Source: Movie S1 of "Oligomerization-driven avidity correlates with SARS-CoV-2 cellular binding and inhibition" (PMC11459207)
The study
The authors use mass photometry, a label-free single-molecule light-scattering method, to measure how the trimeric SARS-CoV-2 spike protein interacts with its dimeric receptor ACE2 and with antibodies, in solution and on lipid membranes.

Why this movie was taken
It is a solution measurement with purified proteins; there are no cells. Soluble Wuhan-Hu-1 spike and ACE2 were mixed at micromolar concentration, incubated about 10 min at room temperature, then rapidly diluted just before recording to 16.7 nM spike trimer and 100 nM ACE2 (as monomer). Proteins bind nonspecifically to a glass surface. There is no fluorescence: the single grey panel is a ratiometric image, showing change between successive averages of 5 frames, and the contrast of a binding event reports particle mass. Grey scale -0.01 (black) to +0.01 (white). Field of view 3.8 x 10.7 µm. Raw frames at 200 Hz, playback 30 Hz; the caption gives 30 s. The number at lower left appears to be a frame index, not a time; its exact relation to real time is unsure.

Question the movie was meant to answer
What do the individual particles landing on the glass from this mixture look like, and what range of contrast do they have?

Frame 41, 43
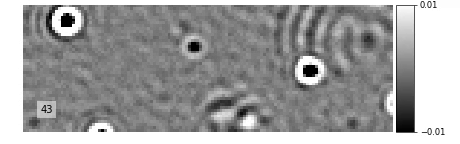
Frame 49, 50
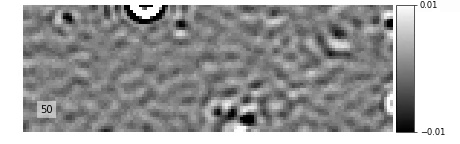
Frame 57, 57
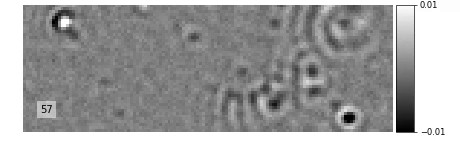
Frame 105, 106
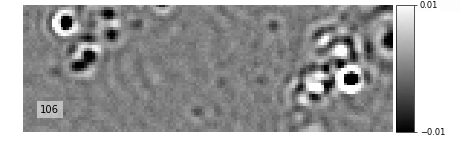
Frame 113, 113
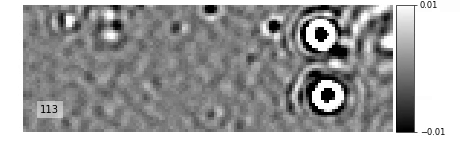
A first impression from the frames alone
Long-lived active sites begin with a very heavy landing, yet a similar neighbour falls silent. Seen: an off-scale, strongly haloed core sits at the upper-left site at frame 41, where nothing stood out at frame 9, and the site then changes sign into the last frames. The upper-right ringed core of frame 113 leaves a pair at frame 121, and weak pairs recur near that place (frames 805, 919, 3657). The notes tie the lower-right site to a very heavy landing at clock 1086. The lower ringed core at frame 113, similar in strength and under 2 µm from the upper one, loses its signal completely. Inference: common stage vibration should make both ringed particles flicker, so the difference points to particle-specific loose attachment, such as a single tether, a soft aggregate or a poor contact. This favours a landed particle over a pre-existing sticky patch.

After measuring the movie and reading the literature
A few heavy particles flicker after landing
In one label-free movie of spike and ACE2 proteins landing on bare glass, four very heavy particles go on flickering at their landing spots, and the neighbour thought to fall silent is one of those four.

The first reader saw three places that stay restless after a very heavy landing and a fourth that fell silent. All three restless sites are real. The silent one is not silent.

I measured 572 supplied frames against 317 random patches. Upper-left appears between frames 22 and 36 and lasts to the end, dropping about threefold near 1080. Upper-right starts at frame 113, is violent for about 150 frames and then weakly active. Lower-right is ordinary glass until it lands at 1086, then stays two to three times above background.

The lower particle of frame 113 looks blank in stills because its later flicker is weak. In calm frames it reads 0.066 against a control maximum of 0.049, equal to its neighbour, and its activity stays on the landing point in three periods. The two differ early, two- to threefold, but a diffusing object lies near the upper one. The intended internal control is lost.

Other measurements support part of the inference. At three sites, same-frame signals correlate between -0.18 and +0.10, whereas injected common motion gives 0.47-0.75. Across 191 landings, rough strength correlates with later activity (rho 0.45) but not earlier activity (0.01); without the three landing sites it is still 0.43.

Several results limit this. Only 6 of 15 landings in the strongest class are above control in both later windows, and only 3 strongly. One strong-ringed landing became nearly quiet. The pre-landing test works only for lower-right. A few weak correlations between sites, mostly negative, are unexplained. Strength is clipped.

What is seen is persistent local flicker at four sites. That it is residual motion is inferred, about 70%; tether, softness and poor contact are untested. Exchange of small proteins is less likely, as the paper found little unbinding from glass, but is not excluded.

The paper prints the frame-113 event in Fig. 1E and plots the heavy mass tail; nothing I read or viewed follows particles after landing. Nearest in print, PMC13046394 uses such flicker to count tethered viruses and expects nonspecific landers to stay still; mass photometry already names short-lived wobblers. What is left is four exceptions in one movie. Other movies cannot test it. Unclipped raw frames and a spike-only control would decide.

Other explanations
(a) Common stage or focus motion as main cause: about 7%. The test would detect fully or half-common motion but not a small share; the injection covered three sites, not upper-left.
(b) Pre-existing sticky or rough patch: about 8%. Excluded for lower-right only; the other three land in the crowded opening frames and cannot be tested.
(c) Repeated binding and unbinding of small proteins on the landed particle: about 12%. Signs are near balanced (lower-113 4.5% above, 6.8% below), which motion or fast exchange could give. The supplement says no unbinding was detected for spike or its complexes, and ACE2 unbinding was under 8% of counts, but for glass in the nM experiments, not for landed aggregates.
(d) Display, compression or label artefact: about 3%; sites avoid the label, no duplicate frames.
Separate question: do the frame-113 neighbours differ in attachment? About 35%. A diffusing ringed object near the upper one or a difference in size could make the early gap.

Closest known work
Nearest: PMC13046394 (opened). Interferometric imaging of tethered virus particles; persistent fluctuation at one place marks tethered motion and is used for counting. Same: fixed-site fluctuation. Differs: engineered tether; it expects nonspecific landers to remain stationary. Left as new: four particles on bare glass without an engineered tether that keep fluctuating, cause unproved.
PMC12875028 (opened): names wobblers, rollers and unbinders in mass photometry; wobbling simulated for 2-15 frames, performance given for 30-800 kDa. Differs: short events, treated as error.
PMC5491521 (opened): bacteria on glass vibrate more when adhesion is weaker. Similar idea, much larger objects.
PMC12328894 (opened): large DNA plasmids give non-circular landings; not lasting flicker.
PMC11342371, PMC9650645: openings only.

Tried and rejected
Rejected: the silent neighbour. Rejected as main cause for three sites: common motion. Rejected: every heavy landing makes an active site; only 6 of 15 in the >=12 class pass both windows, and 1632, 2220, 2227 and 3165 stay within controls. Rejected: strongest second ring always means activity (127 is nearly quiet). Not recoverable: true contrast, because of clipping and 7-frame sampling. Uninformative: S2 and S5.

